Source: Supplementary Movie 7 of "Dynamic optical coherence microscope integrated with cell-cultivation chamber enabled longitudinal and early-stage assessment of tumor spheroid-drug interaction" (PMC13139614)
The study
The authors combine a label-free dynamic optical coherence tomography (OCT) microscope with a small culture chamber (37 °C, 5% CO2) and follow human breast cancer (MCF-7) spheroids treated with anti-cancer drugs at several concentrations.

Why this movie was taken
It follows one five-day-old spheroid treated with 1 µM tamoxifen citrate (TAM), in a flat-bottom well; companion movies show untreated spheroids and other doses. Both panels are cut-away 3D renderings of the same spheroid, re-centred at each time point. Left: LIV, the variance over time of the OCT signal. Right: OCDS, the decay speed of the signal's correlation. Both are read as intracellular motion: green is high, red is low. In earlier work, low values matched dead-cell staining and high values matched live-cell staining. There are 26 volumes, one every 4 h, with the clock running from 0 to 100 h; 0 h is 2 h after the drug was added. The scanned field is 1 × 1 mm; there is no scale bar.

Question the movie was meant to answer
Do the size, shape and LIV or OCDS patterns of the spheroid change during treatment with this dose, and if so when and where?

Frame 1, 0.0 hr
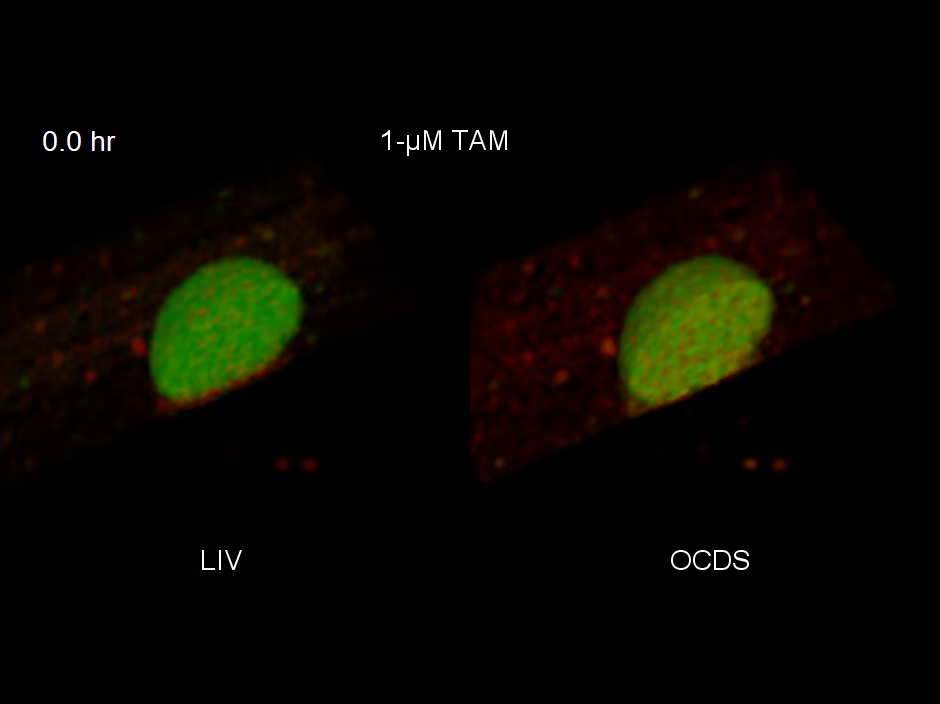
The system is a ball of MCF-7 cells, an oestrogen receptor-positive breast cancer line whose cells cohere largely through E-cadherin junctions. Oxygen, nutrients and drug must diffuse in from the medium, so cells at different depths can live under different conditions. In living cells, motors and other energy-consuming processes keep organelles and cytoplasm moving; LIV and OCDS read that motion without a label. Tamoxifen competes with oestrogen for its receptor. In other MCF-7 work, doses near 1 µM mainly slow entry into the cell cycle, while higher doses can kill more directly, so the test is whether this dose stops growth, kills cells, or does little over four days.

Two hours into treatment, the spheroid is compact, smooth-edged and still active throughout. LIV is high across the cut face, with only small scattered low spots, and no low-motion core suggests central death. OCDS is also mostly high but more finely mottled, probably because it weighs the speed of motion differently. A thin low-LIV band lines the base; it could be less active cells, but the static well floor could produce it too. The low-signal specks outside are probably loose cells or debris. This is effectively the early-treatment baseline.

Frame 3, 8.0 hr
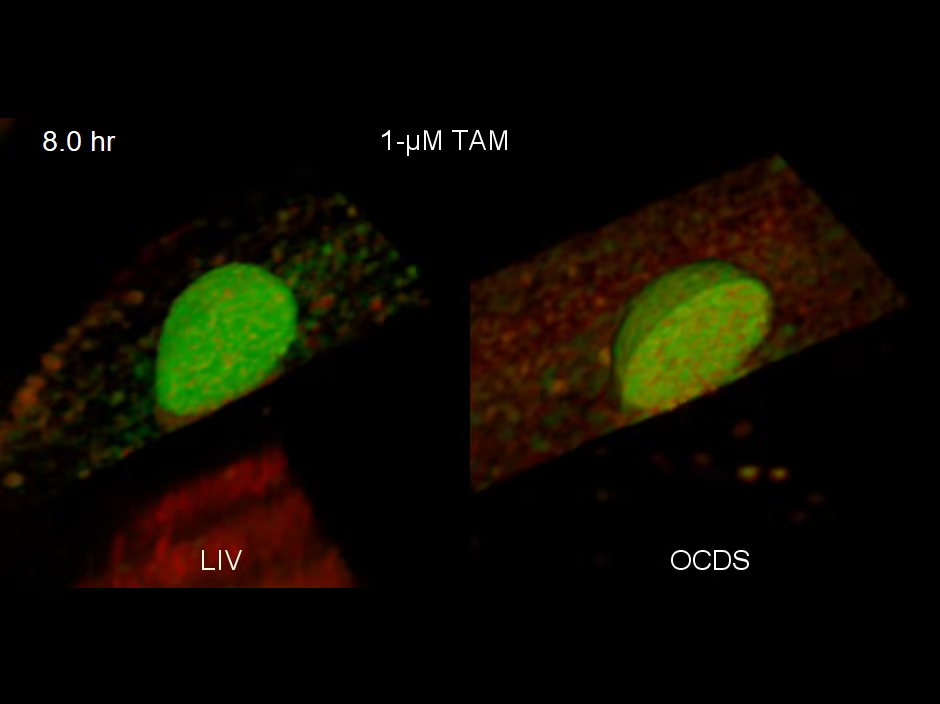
Ten hours after tamoxifen was added, the spheroid's cells are still moving their contents throughout its depth, and the drug has produced no visible damage. LIV remains high across the cut face, OCDS keeps its fine mottling, and neither shows a growing low-motion core or rim. The smooth outline and similar size suggest that the cells still cohere, with no sign of shedding or swelling.

This argues against rapid killing at 1 µM but says little about growth arrest. In other MCF-7 work, oestrogen-receptor blockade acts mainly in G1, so cells already past that point can still divide, and slowed growth takes a day or more to show.

The low-LIV band under the spheroid looks fainter now, while the signal from the well floor and the region below it has also changed, mainly in LIV. That is probably a change in floor position or rendering, which favours a floor contribution to the band over dying basal cells. The stronger LIV speckle around the spheroid is therefore not good evidence of cells leaving it.

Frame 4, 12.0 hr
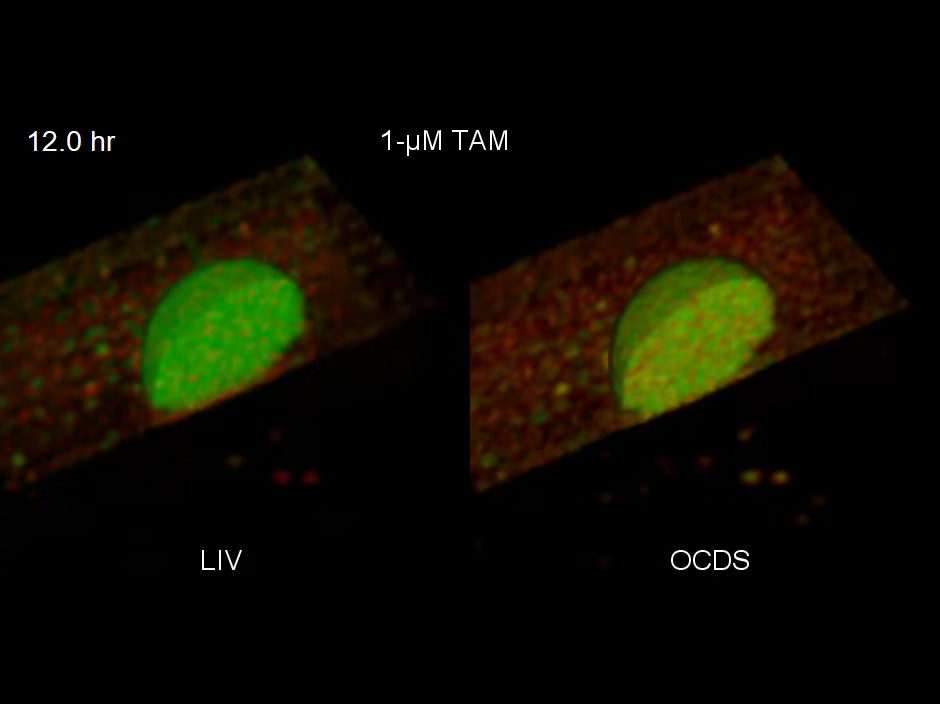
Fourteen hours into tamoxifen, the spheroid's cells are intact and active, and the tissue has begun to enlarge. It is about 5 to 10% wider than at 0 h in LIV and OCDS alike. The extra broadening in LIV since 8 h is mostly the rendering of the curved surface, part of which had dropped out then, but the OCDS outline, less affected by that dropout, has widened too. Cells already past the G1 block can still divide, so growth this early does not show that tamoxifen is failing, and the study's untreated spheroid has widened by a similar amount.

LIV stays high from the surface to the centre of the cut face, and its low spots remain small and scattered. OCDS looks slightly coarser in its mottling, but this is too small a change to separate from volume-to-volume variation, and no low-motion core or rim is forming.

The low-LIV band at the base persists and now runs into the similar signal of the well floor, which supports a floor contribution, though less active basal cells remain possible.

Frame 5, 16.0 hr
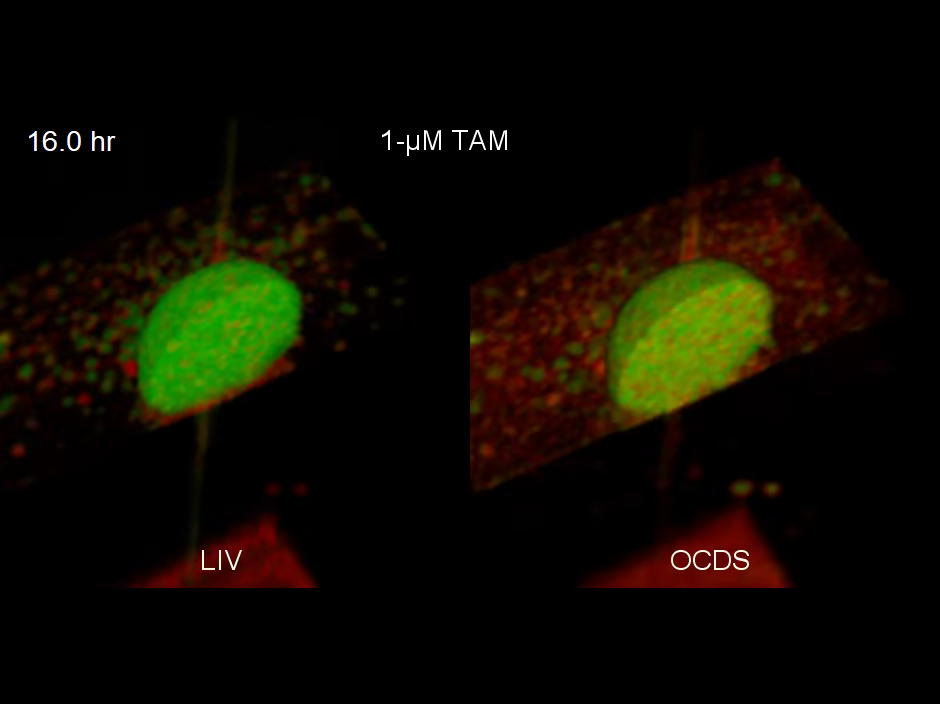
Eighteen hours into tamoxifen, the spheroid's cells remain intact and active, and the drug has caused no visible loss of motion. LIV is high from surface to centre, OCDS keeps its fine mottling, and neither shows a low-motion core or a dying rim. The outline stays smooth apart from a small point low on one side in OCDS, too slight to call shedding or outgrowth. The spheroid is 4 to 10% wider than at 0 h, with little added since 12 h; the untreated spheroid is about 7 to 8% wider, so there is no sign yet of a growth arrest.

The low-LIV band persists beneath the spheroid although LIV signal from the neighbouring floor has faded. This weakens my case for a floor-only origin: settled debris, light scattered through the spheroid or less active basal cells could also contribute. The untreated spheroid carries a similar band, which speaks against drug-induced basal death. Rounded high-motion spots on the floor, probably loose living cells, stand out more as that background drops, so they need not be newly shed. The vertical streak and the low-motion plane below are probably reflections, not tissue.

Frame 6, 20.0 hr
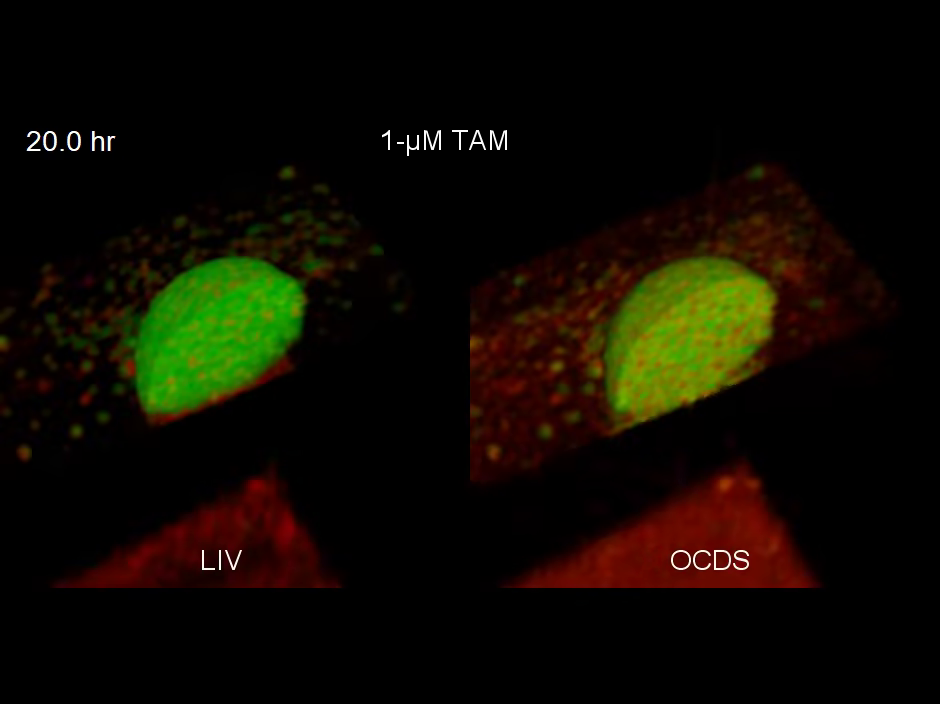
Twenty-two hours into tamoxifen, the spheroid's cells still cohere and keep their contents moving, with no sign of widespread killing. LIV stays high from surface to centre. OCDS shows slightly more small low spots than 4 h ago, but no more than in several earlier volumes, and they are scattered across the cut face rather than gathered into a core or rim.

The spheroid has grown visibly. It is broader than at 16 h in both panels and now roughly 11 to 15% wider than at 0 h. A single step could come from re-centring or rendering, but the gain since 0 h is too large and too consistent between the two measures for that. Cells committed to division before the receptor block may be adding volume, and the untreated spheroid has widened by about 14%, so the drug has not slowed growth so far. The small side point in OCDS is gone, which argues against outgrowth.

The basal band is still low in LIV, yet OCDS there is mixed, with some high values. A uniformly dead layer should be low in both, so this weakens that reading, although OCDS may be unreliable where the signal is weak.

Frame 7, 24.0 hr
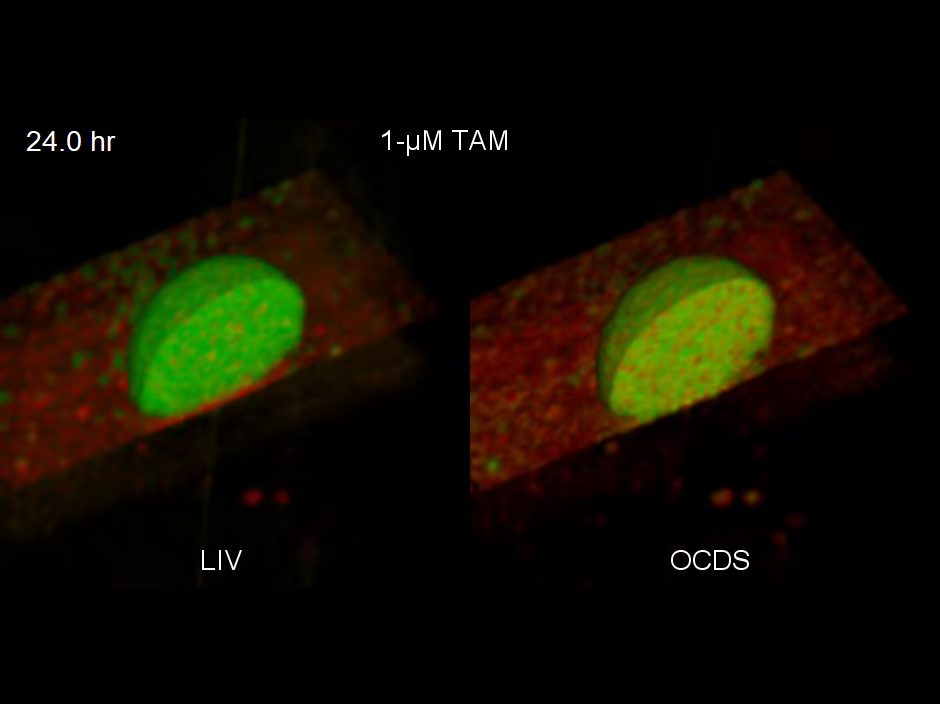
Twenty-six hours into tamoxifen, the spheroid's cells still cohere and keep their contents moving, so a full day at this dose has not caused widespread death. LIV remains high from surface to centre. In OCDS, small low spots still pepper the cut face, perhaps a little coarser, but they form no core or rim, so a regional slowdown is not established.

The low-LIV band beneath the spheroid has thinned sharply, and high LIV now reaches almost to the floor, just as the floor signal returned. A dead basal layer would not regain motion in 4 h, so the band was probably mostly an effect of floor position or rendering, and I now give little weight to basal death.

The spheroid gained only 1 to 3% in width in these 4 h, but it is about 15% wider than at 0 h in both LIV and OCDS. The untreated spheroid has also gained about 15%, so a day of tamoxifen has not visibly held back expansion. In other MCF-7 work at 1 µM, cell number still rose for five days, with a longer doubling time (PMC1976853), so early growth with the receptor blocked is not surprising.

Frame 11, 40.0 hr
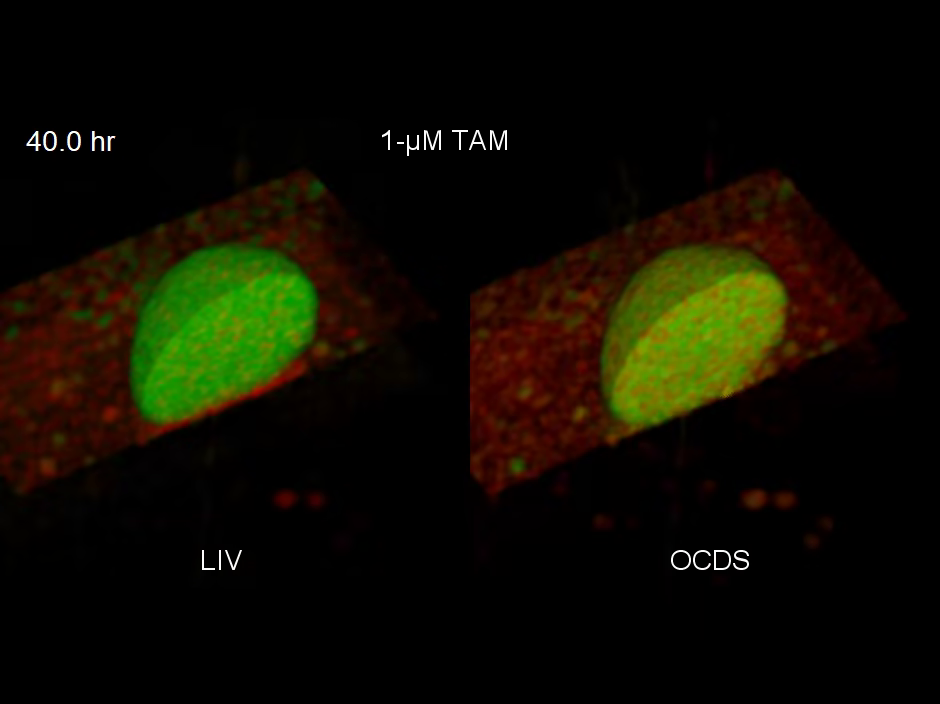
Forty-two hours into tamoxifen, the spheroid's cells are still alive by their motion, and the tissue has kept growing, now nearly a quarter wider than at 0 h. It is 5 to 8% wider than 16 h ago in both LIV and OCDS, mostly by 32 h. The growth is mainly sideways: the cut face has gained almost no height over these hours, so cells may be adding volume along the well floor more than upward. Continued division is the likeliest cause, which argues against complete growth arrest; cell enlargement or looser packing could contribute. The untreated spheroid widened by 4 to 8% over the same hours, so partial slowing in G1 is not visible here.

The LIV cut face has become more finely peppered with low spots since 32 h, perhaps because motion has slowed in some scattered cells, but high LIV still dominates. OCDS shows no matching change, and neither measure shows a low-motion core or dying rim. The low-LIV basal band shifted along with the well floor at 28 h, further supporting a floor origin.

Small rounded bodies with fairly high motion lie beside the base, separate from the smooth margin; they are probably loose living cells or small clusters.

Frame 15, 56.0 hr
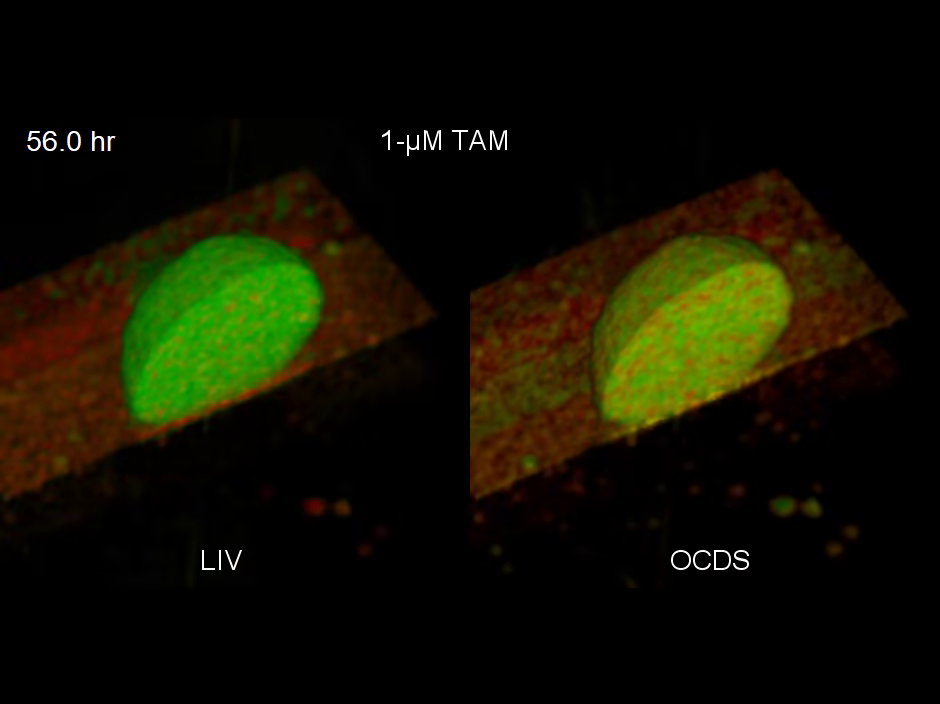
Fifty-eight hours into tamoxifen, the spheroid is still growing and its cells still move their contents from surface to centre. It widened by 8 to 10% over these 16 h in both LIV and OCDS, and the cut face gained about as much in height, through small, mostly progressive steps. That strengthens the case for real growth over re-centring or rendering. Continued division is the likeliest cause, so 1 µM has probably not stopped the cycle in most cells. The untreated spheroid widened by only 5 to 7% over the same hours, so no G1 slowing shows at the level of the whole tissue, although one spheroid of each kind cannot exclude a small effect. Cell enlargement or looser packing could add volume too.

The fine LIV low spots I tentatively read at 40 h as slowing cells have not spread or merged, so they now look more like normal variation between cells or measurement noise. OCDS is somewhat more mottled with low spots, but they are scattered and the floor's OCDS changed as well, so I would not call it a drug response. No low-motion core or rim has formed, and the smooth surface suggests that the cells still cohere.

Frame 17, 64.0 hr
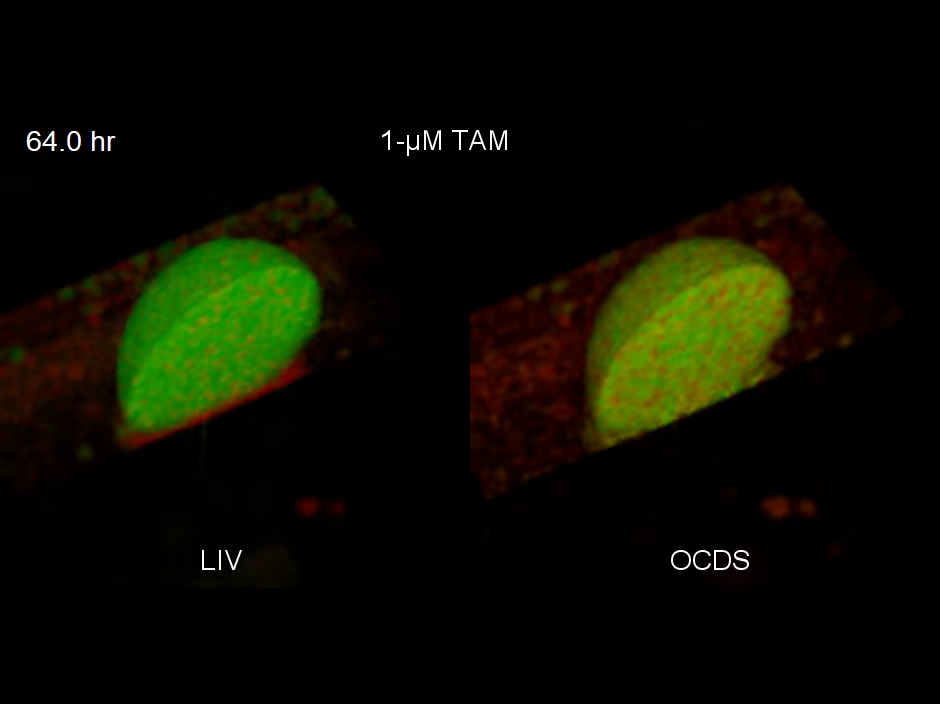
Sixty-six hours into tamoxifen, the spheroid's cells still cohere and keep their contents moving, and their growth has added little visible size in these 8 h. The spheroid is about 2 to 3% wider in both LIV and OCDS, which fits continued slow division but is close to the variation between volumes. It therefore shows neither a new slowdown nor an arrest.

High LIV still runs from surface to centre, with only scattered low spots. The OCDS mottling I noted at 56 h has not spread or merged, so it was probably cell-to-cell variation or noise. Neither measure shows a low-motion core or dying rim.

The low-LIV band beneath the spheroid has thickened again, from 60 h, as the surrounding floor signal faded and shifted. OCDS there includes high values, unlike a uniformly dead layer, and the band has come and gone before. Floor position or light scattered through the spheroid remains likelier than basal death, though less active basal cells are not excluded.

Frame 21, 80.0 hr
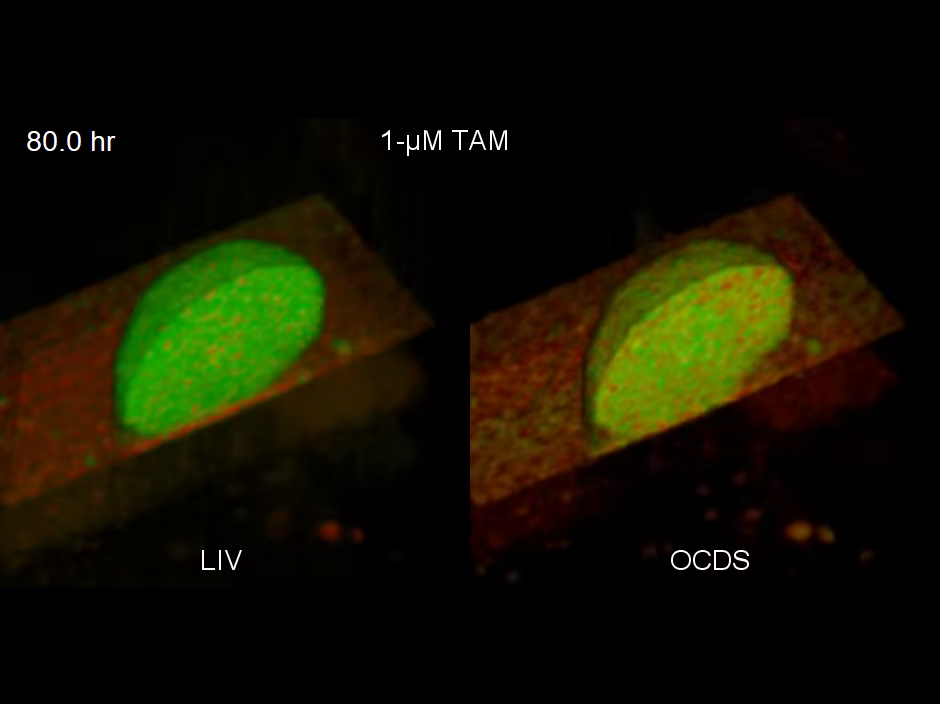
Eighty-two hours into tamoxifen, the spheroid's cells still cohere and keep their contents moving, but expansion has slowed. The spheroid is only 3 to 5% wider than 16 h ago in both LIV and OCDS, against 8 to 10% between 40 and 56 h. Most of that came by 72 h. In OCDS the untreated spheroid gained 4 to 8% over the same 16 h, so partial slowing by receptor blockade is now possible, though one spheroid of each kind and rendering variation leave it unproven.

LIV low spots look coarser and slightly more gathered near the centre of the cut face at 80 h. Inner cells may be slowing, since oxygen is scarcest there, but OCDS in the same region is relatively high, so this is not a dying core. The untreated spheroid, by contrast, has a small low-motion centre in both measures from about 72 h, so the treated one is now keeping its centre more active.

A rounded high-motion body, roughly a tenth of the spheroid's width, appeared beside one side near the base at 68 h and lay close to the margin at 72 h; it is probably a small cluster of living cells. The basal low-LIV band has thinned again as the floor signal rose, which favours a floor effect over basal death.

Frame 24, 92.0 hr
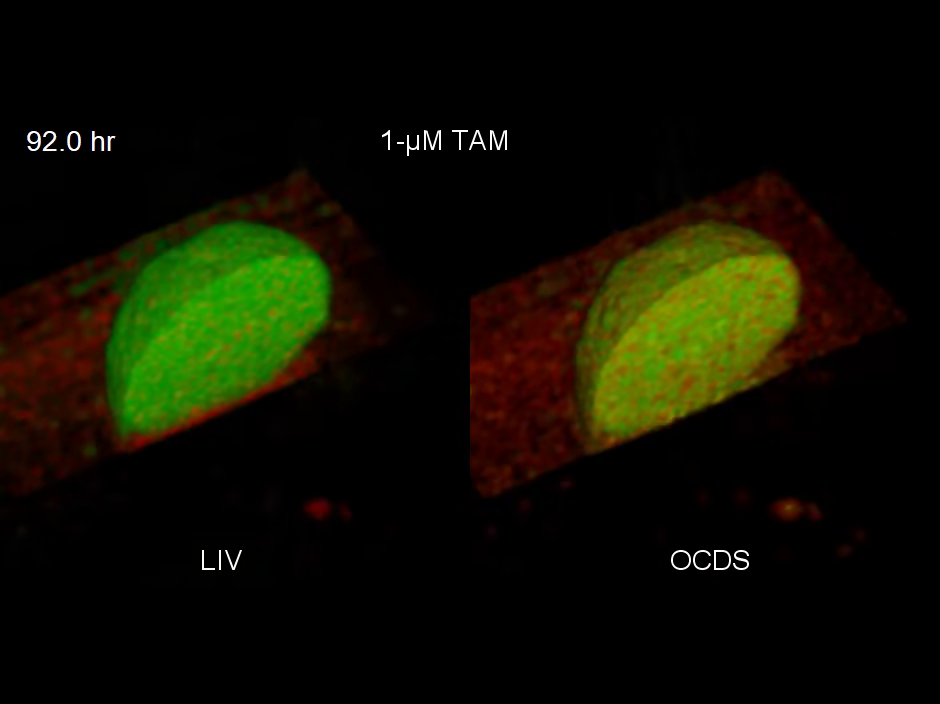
Ninety-four hours into tamoxifen, the spheroid's cells remain active from surface to centre, and the tissue has enlarged again, still slowly. The cut face is 3 to 4% wider than at 80 h in both LIV and OCDS, with almost no gain in height; the whole outline widened slightly more, with a step at 84 h that rendering probably sharpened. So growth has not levelled off. Continued division is the likeliest source, with cell enlargement or looser packing possible. The untreated spheroid widened by 6 to 7% over the same 12 h, which keeps partial slowing by tamoxifen open.

The central LIV low spots did not persist as a cluster and are scattered again, and OCDS stays relatively high there, so inner-cell slowing loses support. The untreated spheroid now has a distinct low-motion core in both measures, which this one lacks.

The high-motion body beside the base sat almost against the margin at 88 h and is no longer separate at 92 h; the cells may have joined the spheroid or left the rendered slab. The curved surface looks slightly rougher, but no cells are clearly detaching. The low-LIV basal band has thickened as the signal below the floor faded, while OCDS there still includes high values, so basal death remains unsupported.

